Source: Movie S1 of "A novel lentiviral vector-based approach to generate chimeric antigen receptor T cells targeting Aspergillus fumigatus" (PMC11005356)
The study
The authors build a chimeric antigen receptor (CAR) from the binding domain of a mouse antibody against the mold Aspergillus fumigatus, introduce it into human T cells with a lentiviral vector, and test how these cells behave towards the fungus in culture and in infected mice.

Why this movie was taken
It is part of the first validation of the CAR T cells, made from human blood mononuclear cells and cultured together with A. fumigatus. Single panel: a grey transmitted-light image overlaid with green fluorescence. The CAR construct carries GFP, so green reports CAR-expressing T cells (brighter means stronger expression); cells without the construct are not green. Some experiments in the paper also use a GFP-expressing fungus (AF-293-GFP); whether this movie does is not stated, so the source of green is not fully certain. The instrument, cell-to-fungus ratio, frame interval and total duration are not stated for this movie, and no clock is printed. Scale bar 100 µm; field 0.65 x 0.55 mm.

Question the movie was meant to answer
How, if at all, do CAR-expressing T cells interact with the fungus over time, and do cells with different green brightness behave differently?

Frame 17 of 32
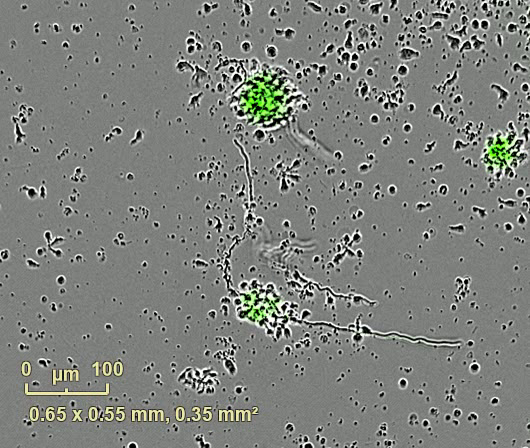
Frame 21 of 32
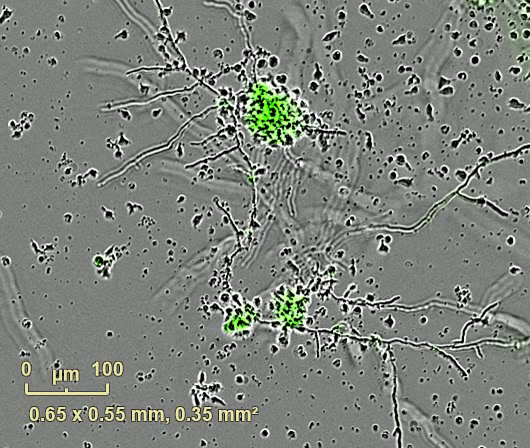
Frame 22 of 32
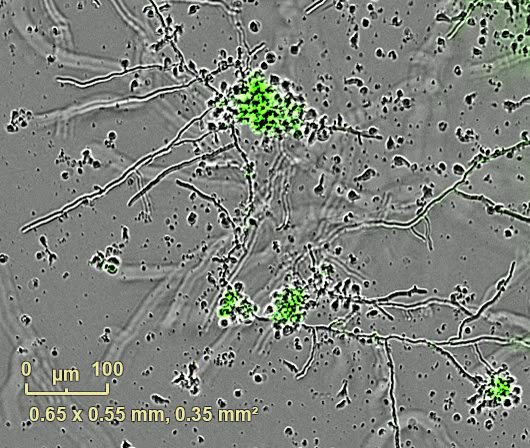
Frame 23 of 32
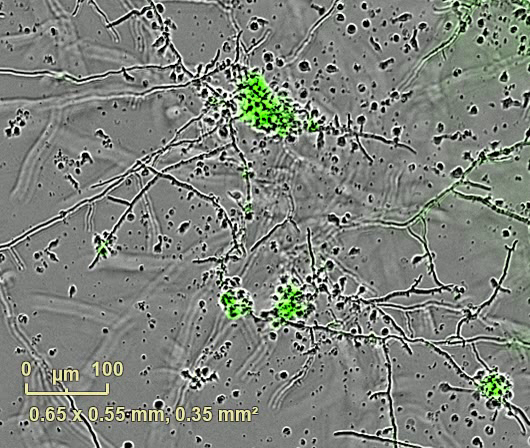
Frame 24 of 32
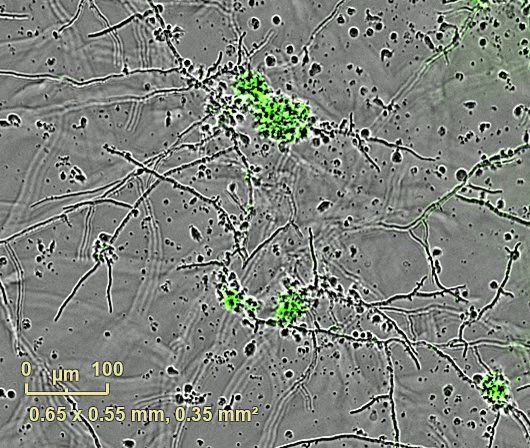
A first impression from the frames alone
Branches fan out densely where hyphae meet the big T-cell cluster. Seen in the frames: many branches appear within a few frames around the left flank of the bright cluster, whereas the long, mostly bare hypha growing from the lower aggregate runs far before producing a few laterals. In neutrophil work, immune contact can trigger hyphal branching. A similar contact-induced response to T cells is a guess. It would mean that T cells redirect rather than contain growth, multiplying tips. Alternatives are several germlings hidden under the cluster, converging filaments, or normal branching of older hyphae.

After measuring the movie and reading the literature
Hyphal fan beside T-cell cluster resembles ordinary growth
A spray of mould threads does appear beside the big cluster of engineered T cells, but at least three of about ten threads were there before the neighbouring thread arrived, and the few true side branches give no evidence that T cells cause branching.

Does the touch of engineered T cells make a mould branch? This movie cannot test that: it has one fan, no control film, no third dimension, and too few branches. What it can do is check the picture that prompted the idea, and that picture does not hold.

The fan is real. Between frames 18 and 22, hourly images, about ten filaments come to radiate from the bright cluster. But 3 of 10 are present in frames 16-17, before the hypha from the lower aggregate arrives in frame 18. Another 2 emerge from the cluster with hidden roots, 1 is the arriving hypha, and 4, one doubtful, are its side branches. I infer that fungus already lay in or under the cluster; shape and continued growth, not green signal, identify the early filaments.

Nor is the comparison hypha bare. By frame 22 the upper hypha carries 5 laterals in 339 µm, the right-going hypha 5 in 281, a second right hypha 3 in 174 and a top-right hypha 3 in 265. The right-going hypha branches in the same hours. The stretch at the cluster has 3-4 laterals in 148 µm, against 4 in 177 µm on the sparse stretch, a ratio near one but with an interval from 0.1 to 6.4.

Some measurements lean the other way. Pooling 16 laterals, density within 45 µm of large clusters is 2.1 times that elsewhere (interval 0.5-6.9, P=0.17), falling to 1.6 without the doubtful branch. One lateral beside the cluster appears unusually soon. In the paper's Fig 6B, at 500:1, branch points fall less than hyphal length. At the movie's own ratio, 100:1, both fall roughly together.

Neutrophils do provoke branching in this fungus, tied to stalling of the tip (PMC5261818). The one tip followed here did not slow at hourly resolution: about 45, then 84-94, then 76-86 µm per hour. A brief pause would be missed.

The source shows this field in Fig 3B with the fan cropped off; the passages read do not discuss branching at contact. Fig S1 images could not be opened.

The simplest reading is ordinary, already known mycelial growth where T cells had settled on fungus, with converging filaments. A contact effect remains possible, about one chance in ten, but is not supported. Fungus alone, untransduced cells and beads, imaged in 3D every few minutes with a wall dye, would decide.

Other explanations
1. Contact-induced branching by CAR T cells, about 10%. For: known for neutrophils (PMC5261818); nominal excess near clusters. Against: excess shrinks to 1.0-1.6 without one doubtful lateral; 3 of 10 filaments precede arrival; no slowing of 1 of 1 tips. The decisive test, matched contacted and bare segments with controls, cannot be run.
2. Reverse cause: T cells gather where fungus is older or more branched. A contributor perhaps in 25%, compatible with the best explanation. For: the cluster is bright in frame 14, before filaments are visible there. Roots hidden, so untested.
3. Convergence only, without real laterals, under 5%: 3 laterals have clear origins on the upper hypha.
4. Jitter or splice artefact, under 1%.

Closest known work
Nearest: PMC5261818 (opened in passages). Neutrophil contact, mainly near the tip, makes A. fumigatus form new tips; stalled tips phenocopy it, with a 3-fold rise after cold arrest. Same: fungus and idea. Differs: neutrophils, confined channels, tip slowing. A rise of that size is within the interval here, so it is neither shown nor excluded. Left as new: nothing shown.
PMC6538782 (opened in passages): near-linear relation of length and branch points without immune cells; out-of-focus filaments and false branch points.
PMC10986472 (opened, no match for branching): γδ T cells against A. fumigatus.
PMC3991377 (not opened, abstract start only): Dectin-1 CAR T cells.
PMC11005356: source.
No paper on T-cell-induced hyphal branching surfaced in six searches.

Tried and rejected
Density against distance at 30, 45, 60, 80 µm: none significant. Sensitivity to the doubtful lateral: ratios fall to 1.0-1.6. Tip stalling: not seen in 1 tip. Green channel to prove early filaments are fungal: overlay shows only the cluster, so inconclusive. Green as a pure T-cell marker: rejected, fungus is GFP. One script failed on syntax. Roots within the cluster cannot be traced in 2D. Earlier wording that a twofold effect was the limit was too strong; the intervals reach severalfold.

